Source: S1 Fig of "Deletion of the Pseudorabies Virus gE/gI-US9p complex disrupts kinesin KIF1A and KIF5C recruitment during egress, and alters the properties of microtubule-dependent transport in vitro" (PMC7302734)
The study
The authors compare a parental pseudorabies virus (PRV) strain, "P", with a mutant lacking the viral membrane proteins gE, gI and US9p. They examine virion assembly, microtubule-dependent transport in vitro and association with motor proteins.

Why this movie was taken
It is a representative example of the assay used to score particle motility and direction. No living cells are filmed. Membrane-associated P particles were isolated from infected cells (mouse neuronal CAD or pig kidney PK15; the caption does not say which), bound to microtubules in a glass chamber, and imaged at 35 °C as ATP was added. Red: mCherry fused to the capsid protein UL25, marking virus particles. Green (display colour): HiLyte 647-labelled porcine brain tubulin, marking microtubules. White arrowheads: dimly fluorescent seed regions from which the brighter segments were grown; the caption uses them to identify minus ends. Single panel, 20 frames, 6.5 s apart, about 2 min; no printed clock. Scale bar 5 µm.

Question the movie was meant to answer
Do the virus particles change position relative to the microtubules, and if so, in which direction relative to the marked seeds?

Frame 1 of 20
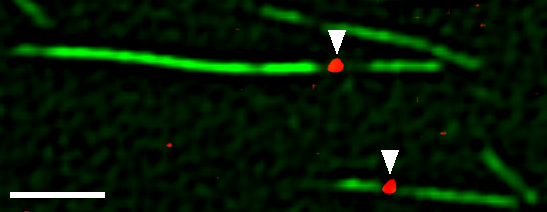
This is a transport system rebuilt outside the cell. PRV capsids, tagged through mCherry-UL25 and still associated with membrane from infected cells, are attached to microtubules made of purified tubulin. Any motor proteins must have come along with the viral membranes, since the background mentions none being added. In cells, most kinesins walk toward microtubule plus ends and dynein toward minus ends, and each step is paid for by ATP hydrolysis. An outgoing herpesvirus particle relies on such motors to reach the cell surface or travel down an axon. Supplying ATP therefore tests whether these particles carry working motors, and the direction of travel hints at which kind.

In this frame two particles sit on separate microtubules, each at the dim seed. Bright tubulin extends from both sides of each seed, with one arm clearly longer. Plus ends normally grow faster, so the longer arm probably leads to the plus end, which would make the two microtubules point in opposite directions. That would help separate motor-driven travel from flow or stage drift, which should push both particles the same way. The upper long arm, except at its far end, carries nearly twice the tubulin signal of the short arm, so it may be two overlapping microtubules, which would make its polarity less certain.

The particles are bound, but one frame cannot show whether motors hold them or whether ATP has reached them. Each spot is blurred by diffraction, so it need not be a single virion.

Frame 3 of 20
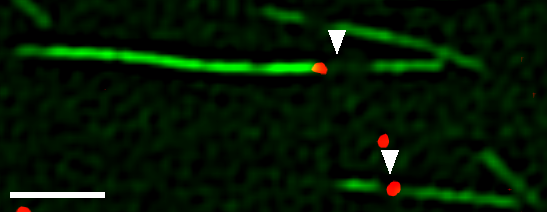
The particle on the upper microtubule has started to travel along its track. It stayed at the seed for the first 6.5 s, then moved about 0.8 µm to the near end of the long bright arm by the next frame. That is away from the marked seed, so probably plus-end-directed, as expected if the viral membrane carries a kinesin that has now bound ATP. The average of about 0.13 µm/s is a minimum, because the particle may have set off late in the interval; the pause could reflect ATP still arriving or a motor not yet engaged.

The lower particle shifts only about 0.2 µm toward its own longer arm. The microtubules themselves hardly move, so the shift is probably real, but a particle settling on its attachment could do the same. The two are not being carried the same way, which argues against bulk flow.

Another capsid signal appears above the lower seed, off any visible microtubule. It may be drifting in solution or resting on the glass, and it is not riding a track.

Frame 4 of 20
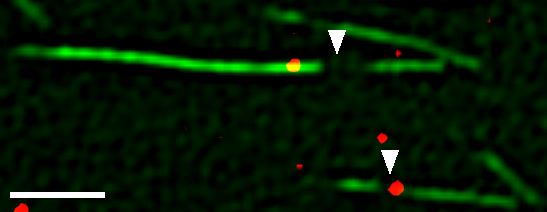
The upper particle is now in a directed run, covering about 1.4 µm farther from the seed in 6.5 s, roughly 0.2 µm/s. It has passed the junction between seed and extension and lies well inside the long bright arm, so the motors kept their grip on the lattice. Two successive steps the same way, with the microtubule itself in place, favour ATP-driven walking over random sliding, probably by a plus-end-directed kinesin. Purified kinesin-1 reaches about 0.5 to 1 µm/s with ample ATP; this lower average could reflect limited ATP, drag between attached motors, or pauses hidden between frames.

The lower particle shifts about 0.15 µm farther along its longer arm, or 0.35 µm since the first frame. That exceeds any movement of its microtubule, but it is too short to tell slow stepping by weakly engaged motors from an attachment that is giving way.

The capsid signal above the lower seed barely moved, so it is probably held on the glass for now; a free virion should diffuse several micrometres in this time.

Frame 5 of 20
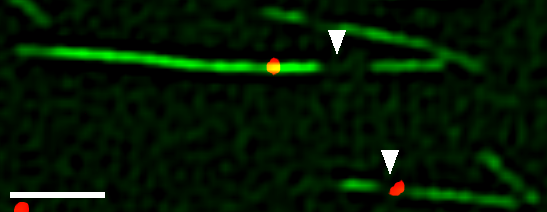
The upper particle keeps walking away from its seed, gaining about 1.1 µm in 6.5 s, or 0.16 µm/s. It has now gone roughly 3.3 µm over three intervals in the same direction, with no visible reversal or detachment. In other single-molecule work, one kinesin-1 typically lets go after about 1 µm, but a kinesin-3 dimer averages several micrometres (5.6 µm for KIF1A in PMC7939386), and the PRV protein US9p is known to bind KIF1A (PMC3602541). The distance alone therefore does not require a team. The time does suggest one: those single KIF1A dimers stayed on for only a few seconds, so several motors probably share this cargo, though scarce ATP or a passive membrane-microtubule tether could also prolong contact.

The lower particle advances hardly at all here, about 0.05 µm, yet it now lies 0.4 µm from its starting point toward its longer arm. Its neighbour moves on, so lack of ATP throughout the chamber is an unlikely explanation; hindered or weakly engaged motors, or a non-productive attachment, are more likely.

The capsid signal above the lower seed has disappeared. It was probably weakly held and released, although it may have left focus or dropped below the display threshold.

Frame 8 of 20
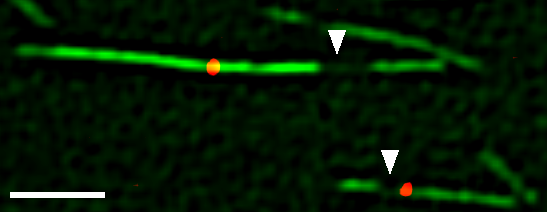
The upper particle is still walking away from its seed, so its motors have now carried it about 6.5 µm without a visible reversal or detachment. It gained another 3.2 µm in 19.5 s, but unevenly: roughly 1.1, 0.6 and then 1.5 µm per interval. Progress that slows and recovers while the microtubule stays in place suits a cargo held by several motors, probably kinesins, some of which briefly stall or drag. The slow interval began at a dimmer stretch of tubulin, so a flaw in the lattice could have hindered them, though one coincidence is weak evidence. Opposing dynein or a passive tether could also cause the slowing; these frames cannot separate them.

The lower particle is creeping. It moved about 0.5 µm over this interval, each time toward its longer arm, and has reached the seed-extension junction, nearly 0.9 µm from its start. Weakly engaged or hindered motors fit this steady progress, although a slowly yielding tether is not excluded. At roughly 0.025 µm/s it is far slower than its neighbour, yet both leave their seeds in opposite directions in the chamber, so each probably follows its own track's polarity toward the plus end.

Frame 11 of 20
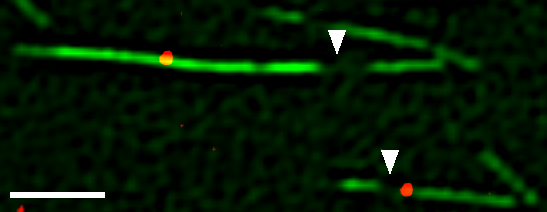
The upper particle's motors kept carrying it away from the seed, then nearly stopped. It advanced about 1.4 µm, 0.9 µm and only 0.2 µm in successive intervals, so its speed fell from roughly 0.2 to 0.03 µm/s, and the last step is close to position error. It is now about 9 µm from the seed, still bound and with no clear reversal. About 8 µm of microtubule lies ahead, so it has not run out of track. Possible causes are a lattice defect, drag from motors that hold without stepping, or opposing dynein; no gap in the tubulin signal marks the site. A team of motors, probably kinesins, could stay attached through such a pause.

The lower particle has stalled at its seed-extension junction. It edged forward about 0.1 µm and came back by the same amount, leaving no net movement. It keeps the nearly 0.9 µm it had already gained, so the earlier creep was real, but hindered motors and a tether that has stopped yielding would both look like this. Both particles slowing might hint at falling ATP, but a fresh run by either would argue against that.

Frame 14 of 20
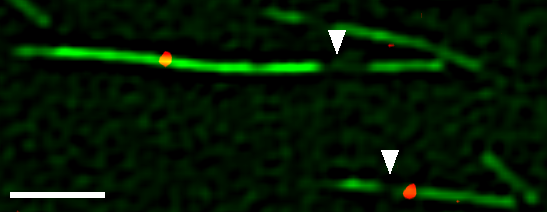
The upper particle has stopped walking but keeps its grip. Over these 19.5 s it moved less than 0.1 µm, within position error, so together with the earlier near-stop the pause has lasted about 26 s. It neither slid back toward the seed nor detached, which makes a winning pull from dynein unlikely, though a balanced tug-of-war would look the same. A loose, diffusing tether should let it wander, so something holds it firmly. Kinesin heads without nucleotide are known to bind the lattice tightly, so motors short of ATP or individually inactive could act as anchors; an obstacle on the lattice or sticking to the glass is also possible.

The lower particle shifted only about 0.15 µm toward its longer arm, barely above its flicker, and remains near the seed-extension junction. With both particles nearly still, falling ATP remains possible but untested. Neither the earlier run nor its direction away from the seed is undone by this pause.

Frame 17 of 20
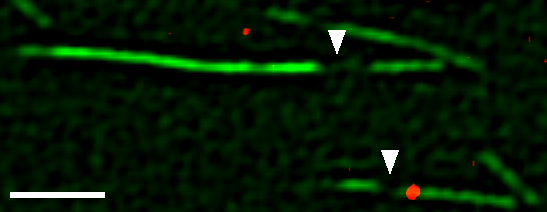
The upper particle has let go of its microtubule, probably because its last engaged motor or motors released. It first advanced about 0.4 µm farther from the seed, ending the pause with a short step in its earlier direction, and was gone 6.5 s later, several micrometres short of the track's end. The microtubule stays intact there, so the track did not collapse beneath it. Bleaching is less likely, since a capsid carries many UL25-mCherry copies and should fade gradually, and the lower particle is still bright. A faint capsid signal appears off the track later, but nothing links it to the lost particle.

Release after a renewed step weakens my idea of motors locked on for lack of ATP, or of permanent sticking to the glass. Only outward travel was seen before the loss, consistent with a plus-end-directed kinesin.

The lower particle moved about 0.15 µm along its longer arm and remains bound. Each shift is close to position error, but it follows a similar gain in the preceding interval, so the creep has probably resumed, at well under half its first pace.

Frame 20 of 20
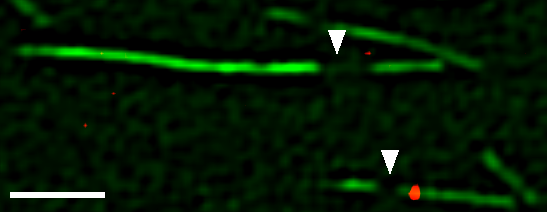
The lower particle stays attached and is still edging away from its seed. Its shift of about 0.1 µm in this interval is small, but it continues the same slow creep, just under 0.01 µm/s since the stall, and the total is now about 1.3 µm over two minutes, all of it net movement toward the longer arm. It has moved off the dim seed and onto the start of the extension. That could be slow stepping by hindered motors or a creeping tether, and the movie cannot tell which. Its partner has not visibly rebound. The upper microtubule remains intact and accessible, but only brief specks appear in the capsid channel, too faint and short-lived to count as a landing. The off-track signal seen earlier has also gone, so it was a passing particle or noise.

Taken together, one particle made a long run, about 9 µm, away from its marked seed before pausing and releasing. That supports plus-end-directed transport, probably by kinesin that came with the viral membrane. Kinesin identity, and any role for gE, gI and US9p, would need motor inhibition and the mutant.

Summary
This rebuilt system couples membrane-associated PRV particles to purified microtubules, so any walking must come from motors attached to the particles and fuelled by ATP. Both particles began at marked seeds. The upper one had not moved by 6.5 s, then walked into the longer arm, reaching 2.2 µm by 19.5 s and 6.5 µm by 45.5 s (mostly 0.1–0.2 µm/s). It nearly stopped about 9 µm out from roughly 58 to 85 s, advanced another 0.4 µm, and disappeared from its intact track between 91 and 97.5 s, probably by detaching.

The lower particle crept along its own longer arm. It gained nearly 0.9 µm in the first 45 s, stalled at the seed-extension junction until about 65 s, then edged on at just under 0.01 µm/s to about 1.3 µm by 123.5 s, never slipping back by more than about 0.1 µm. That is more than flicker or drift of the microtubules, although slow stepping and a creeping attachment remain possible. Kinesin probably drove the long run. A team would explain the long attachment, but kinesin-3, which is known to bind PRV US9p (PMC3602541), can cover several micrometres as a single dimer (PMC7939386); no motor was visualised.

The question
Yes, the particles change position, and both move away from their marked seeds. The upper particle shows this clearly in frames 1, 4 and 8, with its later position in frame 14; the microtubule stays in place and no clear reversal appears. The lower particle gives weaker support across frames 1 to 20. The two move in opposite directions in the chamber, each into its longer arm, which argues against flow or stage drift.

The movie answers clearly for one particle and partly for the other. Plus-end direction rests on the seed marking and unequal arms; the upper long arm is bright enough to be two overlapping microtubules, which weakens the polarity argument somewhat. Two particles cannot establish how often this happens, and the movie does not test the mutant or identify the motor.

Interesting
1. The upper particle paused for about 26 s, then stepped on in the same direction. Its motors may have met a lattice obstacle, stalled as a team or balanced dynein. The pause is certain, its cause is not. Faster imaging, ATP titration, dynein inhibition and checking whether other particles pause at the same site would help.

2. The two particles differed about sevenfold in net displacement in the same chamber. They may carry different numbers of active motors, or the lower one may be hindered by a tether. The difference is clear, but two particles say little about its source. Motor immunostaining and membrane markers on tracked particles could relate motor content to speed.

3. Both particles started on the dim seeds. Motors may prefer the seed lattice, but this could be chance or selection of the example; I have low confidence. Scoring landing sites per micrometre of seed and extension, with label densities swapped and the nucleotide state of the seeds varied, would test it.

